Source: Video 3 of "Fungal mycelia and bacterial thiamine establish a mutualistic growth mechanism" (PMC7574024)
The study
The authors grow the filamentous fungus Aspergillus nidulans together with the rod-shaped, flagellated bacterium Bacillus subtilis, and ask how the two organisms interact in space and through metabolism. They use live imaging, mutants, gene expression analysis and mass spectrometry.

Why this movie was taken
It is part of the basic description of the co-culture at the level of single cells, on a minimal-medium agar plate. Bacteria are red and the fungal hypha is green. The methods describe high-speed two-colour confocal imaging of GFP and mCherry, which probably applies here; the exact strains are not stated for this movie. No mutant or drug treatment is mentioned. There is a single panel, and the field includes a hyphal tip, at the left end of the green hypha. Images were taken at about 12 per second; the printed clock runs from 0 to about 32 s. Scale bar 25 µm.

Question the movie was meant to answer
Where are the bacteria relative to the hypha and its tip, and do they change position over about half a minute, and if so, how?

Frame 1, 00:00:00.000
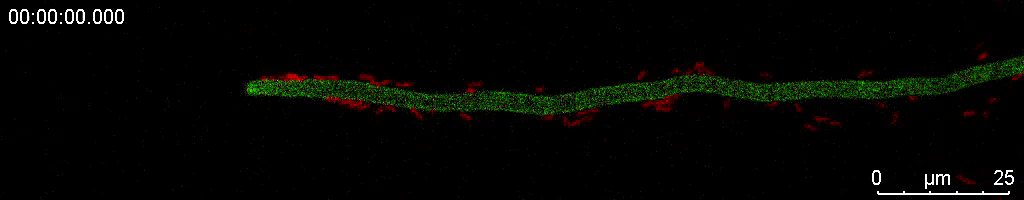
The system pairs a growing fungal filament with motile bacteria on minimal-medium agar. The *A. nidulans* hypha, probably filled with GFP, is a walled tube about 3-4 µm wide that extends only at its apex, where secretory vesicles deliver new membrane and wall material. *B. subtilis* rods, probably expressing mCherry, can swim with rotating flagella, but only where there is enough liquid. In other fungal-bacterial pairs, the water film along a hypha serves as a path across otherwise dry ground, and hyphae can also leak nutrients. The movie asks whether bacteria merely sit on this hypha or travel along it, and whether the tip is a destination. At 12 images per second it can follow swimming, whereas half a minute is probably too short for much tip growth.

At the start, the bacteria are already concentrated along the hypha. Rods line both flanks, many parallel to the wall, and they crowd within roughly the first 20-30 µm behind the apex, while the agar ahead of the tip is essentially empty. Farther back they are patchier, and a few lie several micrometres off the wall, perhaps within a wider liquid film. This distribution fits confinement to a film, adhesion or attraction to the fungus; one frame cannot separate these or show which cells are moving.

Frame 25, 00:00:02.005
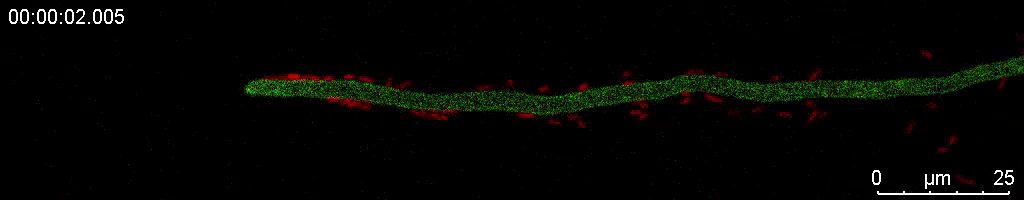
Many of the bacteria are swimming along the hypha rather than sitting fixed to it. Behind the tip region the rods are rearranged every third of a second: a group about 75 µm behind the apex loosens, packs together by about 1 s, then spreads out and is mostly gone by 2 s. Shifts of several micrometres this fast are too large for Brownian motion and fit flagellar swimming, though single cells are often lost where they crowd.

Bulk flow is an unlikely cause, because rods go both ways at once: along one flank a rod runs about 20 µm toward the tip, while on the other flank rods head away from it. The rods nearest the apex keep exactly the same places on both flanks, and so does one rod far off the wall. Such cells say nothing about flow; they may be attached, jammed in a thinner film, or held by attractants.

Most of the movement stays beside the wall, as a liquid film would impose, but farther back a few cells reach about 10 µm away, so the wet zone is probably wider there. The hypha shows no measurable extension, as expected in 2 s.

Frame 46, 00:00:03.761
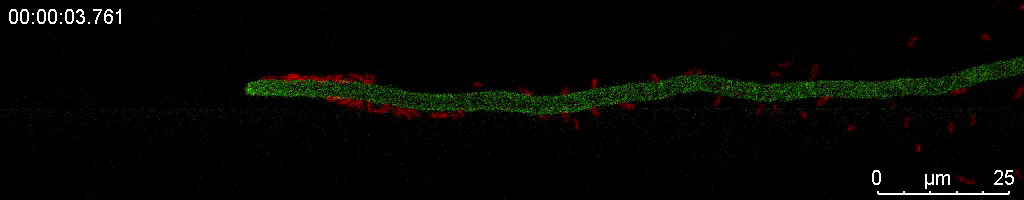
Swimming bacteria are joining the crowd behind the apex. On one flank, what looks like a single rod runs along the wall toward the tip, covering 5-6 µm in each third of a second (roughly 15-18 µm/s, a normal flagellar swimming speed). By 3.8 s it can no longer be told apart from the back of the packed group. On the opposite flank, two separate groups become a nearly continuous row as rods fill the gap between them.

The front of the crowd, just behind the apex, does not shift, and no cell enters the agar ahead. This resembles a traffic jam: a film that thins near the tip would stop arrivals behind those already there. Attachment to the wall or attractants leaking from the tip could also hold them, and one tipward run does not show chemotaxis.

Farther back on the same flank as the tipward run, about 70-80 µm behind the apex, another rod swims the opposite way, about 7 µm rearward in a second. Opposite movement on one flank again argues against bulk flow. Far behind the tip, swimmers spread roughly 10 µm or more from the hypha, which supports a wider wet zone there.

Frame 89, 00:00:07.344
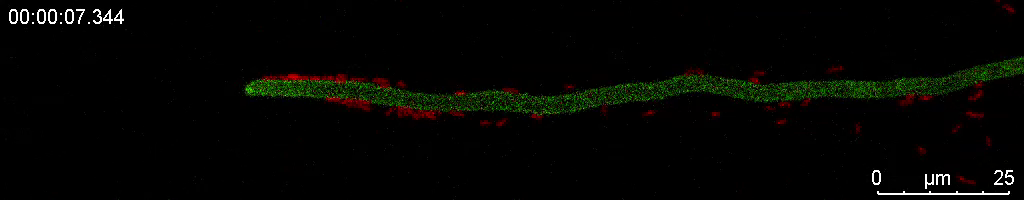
The tip crowd has a fixed front and a restless rear, so only part of it is held in place. Rods line the first 20 µm or so behind the apex on one flank, and the leading few do not shift. On the other flank, the nearly continuous row loosens, its farther part packs into a tight cluster by about 6.8 s, and a gap has reopened by 7.3 s. Rods at the rear can evidently still rearrange, which argues against the whole crowd being firmly glued to the wall.

Swimmers can turn back on their own path. On one flank an isolated rod just off the wall moves rearward to about 66 µm behind the apex, turns at about 6.5 s and heads back toward the tip, to about 61 µm by 7.3 s. Confined *B. subtilis* can back up by reversing its flagellar bundle, but turning the body would look similar here. Along the same flank another rod runs tipward from about 64 µm at 5.5 s to 40 µm by 7.3 s, overtaking a slow rod on the way.

Farther back, rods keep changing position and heading, while the same off-wall rod remains still, probably stranded or non-motile. Traffic continues without a clear net increase at the tip. No rod passes the apex, consistent with a film ending there, though attraction remains possible.

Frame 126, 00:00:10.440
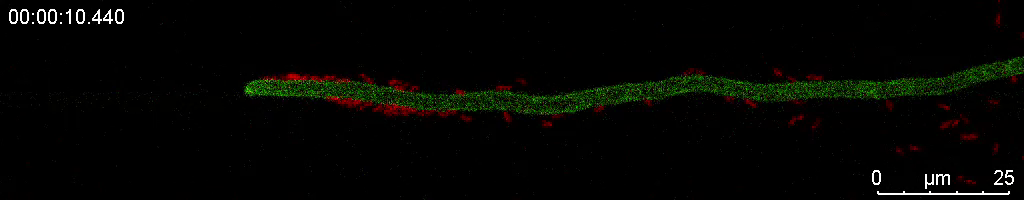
Rods behind the tip keep exchanging places, and some now turn back from the crowd as well as join it. On one flank, its rear segment loosens, splits into two clumps with a clear gap at about 8.9 s, then closes into a compact row by 9.4 s that largely persists. On the other, the rod that had been running tipward slows, turns about 35 µm behind the apex at about 8.4 s without joining the packed group, and moves about 5 µm back by 10.4 s, far slower than it came. Two or three rods also separate from the crowd's rear by 10.4 s, though at this spacing they could be new arrivals.

A rod that turns round short of the tip weakens the idea of a one-way trap or a strong pull toward the apex. The tip population may instead be a balance of arrivals and departures. The leading rods do not shift and none passes the apex, so crowding, adhesion and attraction remain possible there.

The hypha is also supplied from far behind: probably two or three rods travel tipward together along one flank, from about 118 to 92 µm behind the apex between 8.4 and 10.4 s, at roughly 13 µm/s. Others roam off the wall around the same motionless rod.

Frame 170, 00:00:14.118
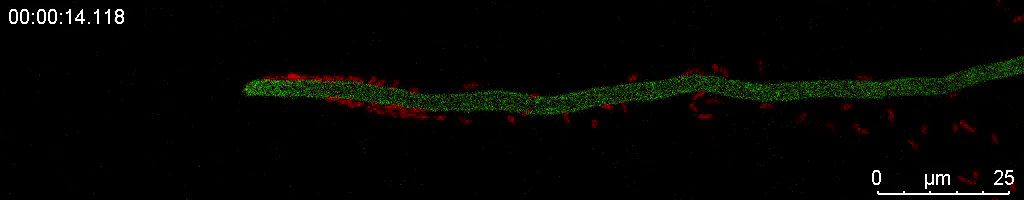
Swimming speed differs from cell to cell and probably with position on the film. About 85-90 µm behind the tip, at a bend in the hypha, one rod arrives just off the wall at about 11 s, shifts roughly 3 µm tipward by 11.7 s, then almost stops about 4-5 µm from the wall. It creeps only another 1-2 µm by 14.1 s while rotating slightly, as its neighbours along the wall keep changing places. It has probably reached thinner liquid at the film's edge, where drag and surface tension stall swimmers; in other bacteria, thin surface films slow swimming through capillary pinning [PMC4725831]. A flagellar pause is also possible.

By 14.1 s several rods have gathered on both flanks of this bend. Two of those on the outer side have lain flat against the wall, without moving, since the start, while the others come and go. Immobile rods are therefore not unique to the tip, and are most simply explained by attachment to the wall.

The tip crowd shows no clear net gain. Its front stays in place while its rear loosens and repacks, supporting slow turnover behind a fixed front. No rod passes the apex, which has itself crept forward by about 0.4 µm since the start.

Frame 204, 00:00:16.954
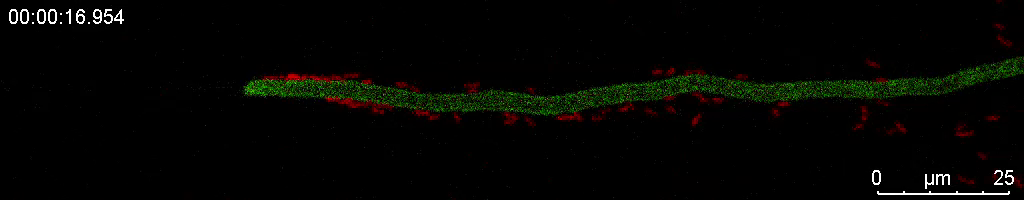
Rods can leave the tip crowd as well as join it, and several now seem to go together. Along one flank the dense row, about 20 µm long at 14.1 s, loosens at its rear by 15.0 s. By 15.5 s a cluster of roughly three rods is separated from it by a gap, and at 16.0 s what is probably the same cluster lies about 7 µm farther from the apex. That is near 14 µm/s, comparable to the earlier tipward run, so it fits active swimming. Flagellar reversal could release jammed cells this way, but cell poles and flagella are not resolved.

By 16.9 s this row has shrunk to roughly 12 µm, and rods are spread along the wall behind it. The crowd's rear is therefore not a one-way trap, whereas its leading rods still hold their places. Near the bend, the stalled rod swings to a steeper angle with little displacement, consistent with being held at a film edge.

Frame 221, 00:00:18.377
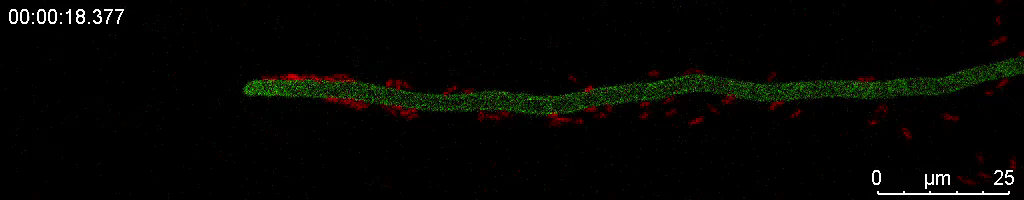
Swimming rods leave the wall as well as follow it, and a run can end abruptly within the film. About 55-60 µm behind the apex, a rod runs along the hypha away from the tip, covering about 7 µm between 17.2 and 17.9 s, at 13 µm/s at its fastest. It then veers off the wall and stays about 3 µm away until 18.4 s. The stop resembles the earlier stalled rod, which remains in place, and again suggests that swimmers are pinned by thinning liquid. A flagellar pause could look the same.

On the opposite flank, rods close into one cluster 51-59 µm behind the apex at about 17.5 s, then separate into two groups with a gap of roughly 8 µm by 18.4 s, as the nearer group moves tipward. The cluster formed where the group that had left the crowd met other rods, so some of its cells may already be heading back. Such brief clustering suggests crowding or chance encounters rather than firm adhesion. At the tip, the rear of the crowd still loosens while its leading rods stay put and none passes the apex.

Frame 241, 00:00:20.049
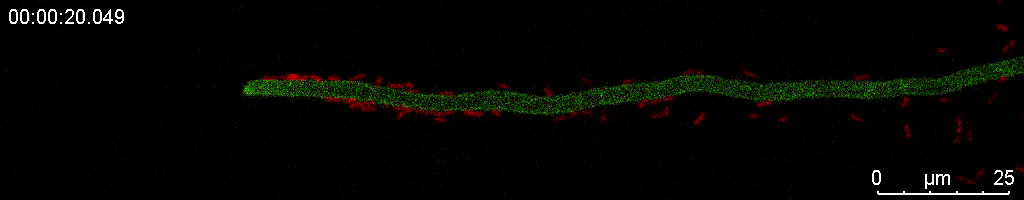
Rods are swimming tipward in small groups and lengthening the crowd from behind. About 55-60 µm behind the apex, a clump of probably two or three rods shifts along the wall at about 6-7 µm/s until 19.0 s, then covers about 9 µm in half a second. At least one rod follows, and by 19.8 s arrivals form a loosely filled row reaching roughly 45 µm behind the apex. Slow, then fast travel fits neighbours impeding one another before breaking free, though individual cells may be exchanged.

On the opposite flank, one rod creeps tipward at about 3-4 µm/s while another moves about 4 µm away from the apex, so each propels itself rather than riding a shared flow. A rod held off the wall stays put until 19.8 s, then probably shifts 2-3 µm, suggesting that pinning or pausing is reversible. The crowd's leading rods barely move and none passes the apex: supply from behind has increased locally, but the limiting front persists.

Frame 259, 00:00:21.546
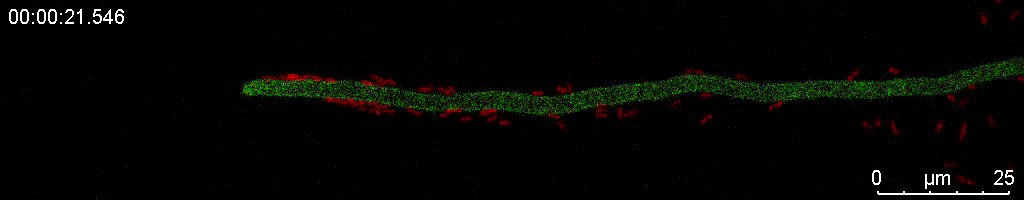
The loose row behind the tip crowd splits: some arriving swimmers join the crowd, while others turn back and gather behind it. On one flank, rods 27-31 µm behind the apex close up with the rods ahead, so that by 20.8 s the crowd is dense out to about 29 µm. Just behind them a small clump moves the other way, from about 33 to 37 µm between 20.5 and 21.1 s, and meets other rods near 40 µm. A gap of about 5 µm opens between crowd and clump. On the other flank, a small cluster 25-30 µm behind the apex barely shifts until 20.8 s, then closes up by about 3-4 µm. Farther back, a rod swims tipward at roughly 10-15 µm/s.

Near-simultaneous packing on both flanks could reflect a brief flow in the film, but neighbouring rods on one flank part in opposite directions, so independent swimming into a blocked path is more likely. Packing is also reversible: the rear thins slightly again by 21.5 s.

The leading rods keep their places and none passes the apex, so new arrivals press up behind a fixed front without pushing it forward. Near the bend, the held rod rotates and shifts by only about 1.5 µm, consistent with partial pinning.

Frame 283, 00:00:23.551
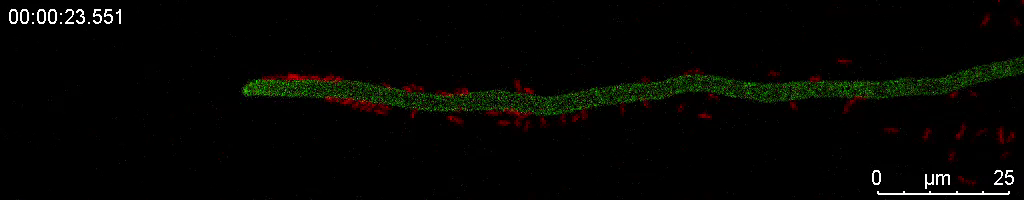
Rods are now moving away from the apex in a small group and mixing with others about 45-60 µm behind it. Along one flank, probably three or four rods shift roughly 7 µm rearward between 21.5 and 22.2 s, at about 9-12 µm/s, which fits active swimming. Their rearward progress then stops being clear, and by 23.6 s rods there form a loose cluster, several of them steeply angled to the wall. Swimmers approaching from farther back may meet them, since a nearby group thins over the same period, but identities are uncertain.

On the other flank, a tilted clump moves rearward more slowly, about 5 µm/s. Such steep angles argue against a film only one cell wide here; rods have room to turn, and turning or flagellar reversal could let them switch direction.

Rods just behind the tip crowd also spread rearward, yet the compact leading rows hold and none passes the apex. Turnover thus remains mainly at the rear. The held rod near the bend swings again with little displacement, still consistent with partial pinning.

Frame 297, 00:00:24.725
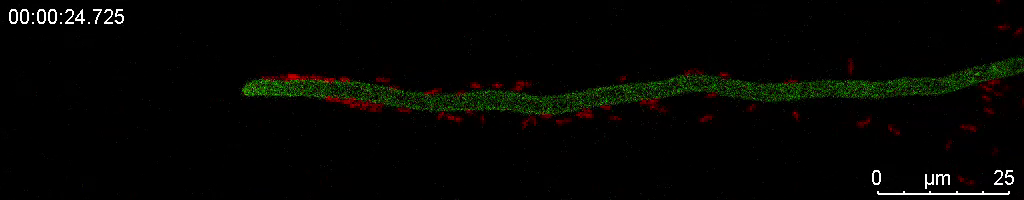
The loose cluster of rods 45-60 µm behind the apex comes apart, so the encounter there was brief and did not leave a stable plug or adherent patch. On one flank the rods pack tightly until about 24.0 s, then separate. Just behind them a group of probably two or three rods swims away from the tip, from about 66 to 79 µm behind the apex between 24.1 and 24.8 s, roughly 20 µm/s. By 24.7 s mostly single rods remain in the old cluster. Neighbouring swimmers can probably turn, slide past one another and disengage because the film here is wider than one cell.

On the opposite flank, probably two or three rods shift rearward by up to 7 µm between 24.0 and 24.6 s, while a steeply tilted rod behind them keeps its place and swings flatter. This neighbour-to-neighbour difference again argues against shared flow, though identities are uncertain.

Much farther back, a rod about 4 µm off the wall holds position, then swings to nearly upright by 24.7 s, consistent with pinning that still allows rotation. The crowd behind the apex thins at its rear on one flank, but its leading rods hold and none passes the apex.

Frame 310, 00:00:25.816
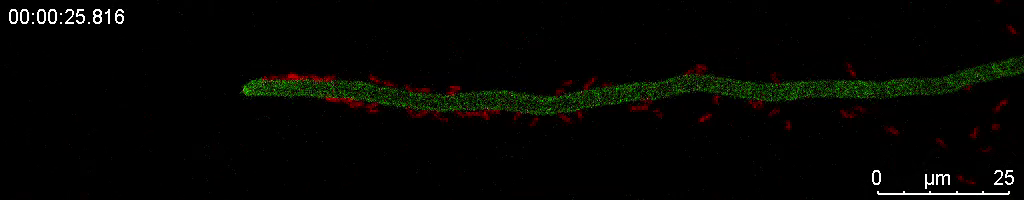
Far behind the tip, about 140 µm from the apex, the wet zone is wide enough for rods to swim freely off the hypha as well as along it. A loose cluster of probably five or six rods on and just off the wall breaks up within about 0.3 s. One rod near the wall then turns steeply and swims away from it, covering about 8 µm from 25.2 to 25.8 s, at roughly 20 µm/s at its fastest. Its neighbour barely moves until 25.2 s, then heads rearward and toward the wall for about 6-7 µm, while a third rod shifts only slightly. Such opposed paths argue strongly against shared flow, and the delayed start shows that a stopped rod can resume swimming, as suspected earlier.

Nearer the tip, rods re-form a loose row 35-50 µm behind the apex on one flank, while those on the other spread farther back. The leading rods hold and none passes the apex, so free swimming still gives way to a static front there.

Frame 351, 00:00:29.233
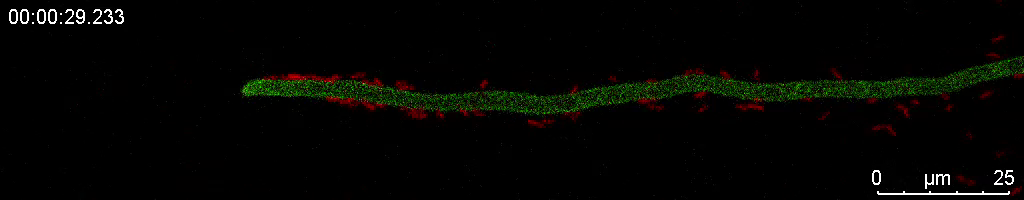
Swimming rods are again feeding the crowd behind the apex, this time mostly along one flank, and they pass rods going the other way. Two rods near a steeply tilted pause 48-52 µm behind the tip until about 27.6 s, then both run tipward, at up to roughly 20 µm/s. The second meets a rod that is moving rearward, and they form a brief clump near 38 µm at 28.7 s. They then part: one continues tipward, while the other goes on away from the tip to about 45 µm by 29.2 s. The row now reaches about 31 µm behind the apex with fewer gaps, so the tipward rods have probably joined its rear. Opposing swimmers can thus get past each other beside the wall.

The opposite flank packs briefly near 37 µm, then thins. This supports two-way traffic with local queues rather than steady accumulation.

The long-held rod near the bend is released: after holding its place for about 16 s it starts moving at about 27.8 s and reaches the wall, some 4 µm away, by about 29.2 s. Its pinning or pause was therefore reversible. A second rod comes to rest near its old place. The leading rods hold and none passes the apex.

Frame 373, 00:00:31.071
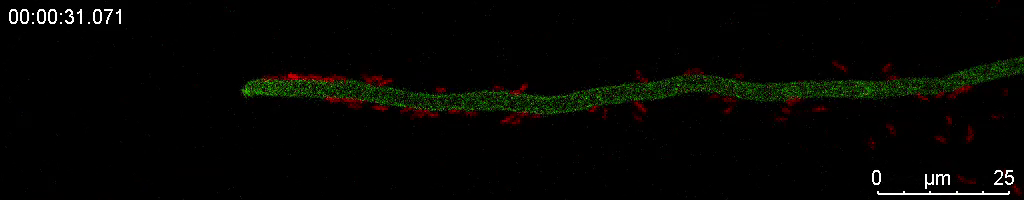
Swimming rods still meet and part along the hypha, so contact between bacteria slows traffic without stopping it. Beyond the bend, about 95 µm behind the apex, one rod moves rearward on one flank at roughly 8 µm/s and meets a nearly stationary rod by 29.8 s. The pair stays together for about a third of a second. One of them then darts away from the tip, covering about 10 µm in a third of a second (roughly 30 µm/s, at the fast end for these cells), while the other stays and returns toward the wall. On the opposite flank, a clump breaks up within a third of a second, and the rod that had come to rest off the wall there has left by 30.5 s, so such stops are again short-lived.

In the tip crowd, a gap opens on one flank about 20 µm behind the apex, separating the dense front from a small rear cluster, so the tighter packing seen earlier did not last. The leading rods hold and none passes the apex. The apex itself has crept forward by just under 1 µm since the start. Far behind, rods still roam about 10 µm off the wall around the motionless rod, supporting active swimming in a wider wet zone.

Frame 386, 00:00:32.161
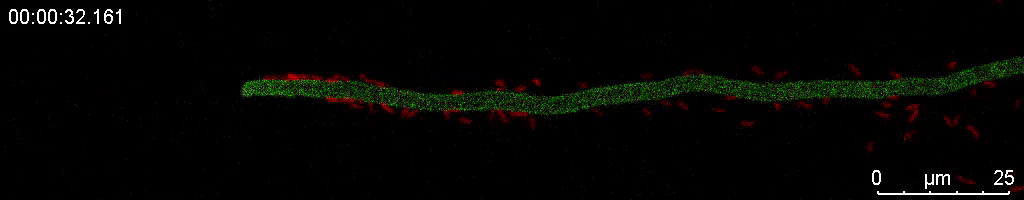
Far behind the tip, about 115-135 µm from the apex, rods swim off the wall into the wider wet zone, so the hypha guides them without holding them firmly. Probably four rods lie along one flank, bunch by 31.2 s, then peel away. By 31.6 s most are up to about 5 µm out, implying roughly 10-15 µm/s, although identities are uncertain. They scatter at different angles and briefly meet in pairs, while rods farther out barely shift or only rotate. Divergent swimming therefore fits better than shared flow.

Nearer the tip, the gap on one flank partly fills as rods spread into it, while another of about 5 µm opens on the opposite flank 32-37 µm back. The leading rods still hold.

Over 32 s, no rod is seen passing the apex, which itself grows forward by about 0.9 µm at a steady 1.7 µm/min, near the usual rate for this fungus [about 1 µm/min, PMC5880334]. The leading rods do not follow; they stay at the same spots on the wall. Bacteria thus travel both ways along the hypha, with turnover behind a fixed front. Such complete stillness fits attachment to the wall better than jamming of active swimmers, though tight pinning in a thin film could look the same, and attraction remains untested.

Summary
The hypha serves as a wet track across agar, and *B. subtilis* rods swim along it in both directions. At 0 s rods already lined both flanks and crowded behind the apex. Runs of probable single cells reached 15-18 µm/s by 3.8 s and about 30 µm/s at 30.4 s, as expected for flagellar swimming; rods moving in opposite directions on the same flank (2-3 s, 28-29 s) argue against shared flow. Some rods turned back on their own path (6.5 and 8.4 s). The crowd's rear gained and lost rods: a group left at about 16 s, arrivals came at 19-21 s while others turned back, groups moved rearward at 22-25 s, and rods rejoined at 28-29 s. Its leading rods did not move at all, and none was seen passing the apex. Farther back, rods swam roughly 10 µm or more off the wall, most clearly at 25-26 and 31-32 s. A liquid film that narrows toward the tip explains where rods swim, but no liquid was imaged; attachment best explains the rods that never move. The apex grew forward by about 0.9 µm, at about 1.7 µm/min.

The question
Bacteria lie mainly along both flanks of the hypha, are densest just behind the tip, and are nearly absent from the agar ahead. Many change position within a second by swimming along the wall, both toward and away from the tip; a few stay still. The movie answers this clearly for location and movement: 0, 10.4, 20.0, 24.7 and 32.2 s show the lasting crowd and changing positions behind it, while 2-4, 16, 20-21, 24-26 and 28-29 s show movement best. It answers only partly what individual cells do, because identities are often lost where rods crowd. It does not show whether the tip attracts rods, holds them by adhesion or simply ends their wet path. In another movie of the study, mutant cells without flagella hardly move along a hypha in 10 s, which supports swimming as the cause of the fast movement here.

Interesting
1. Two populations share the hypha. The leading rods, about 3 µm behind the apex on one flank and 15 µm on the other, keep their places throughout, and so do two rods on a bend about 85 µm back, where swimmers pass freely. Attachment would explain both places better than a jam or attraction to the apex. Known work shows that *B. subtilis* settles lastingly on *Aspergillus* hyphae using its biofilm matrix [PMC7798453], though over hours. The stillness is clear, its cause is not. Test: matrix mutants, and a dye in the liquid.

2. Some off-wall rods stay in place yet rotate. One near the bend was held about 16 s, then moved to the wall at 28-29 s. They may be reversibly pinned at the film's edge; pausing motors are an alternative. Moderate confidence. Test: label flagella and add a little liquid.

3. The apex advances while the leading rods stay put, so they are not carried by tip growth and would be left behind unless swimmers replace them. The advance is steady and the rest of the hypha does not drift, so confidence is good for this half minute. Test: film for 10-30 minutes to see whether swimmers settle on the new wall.

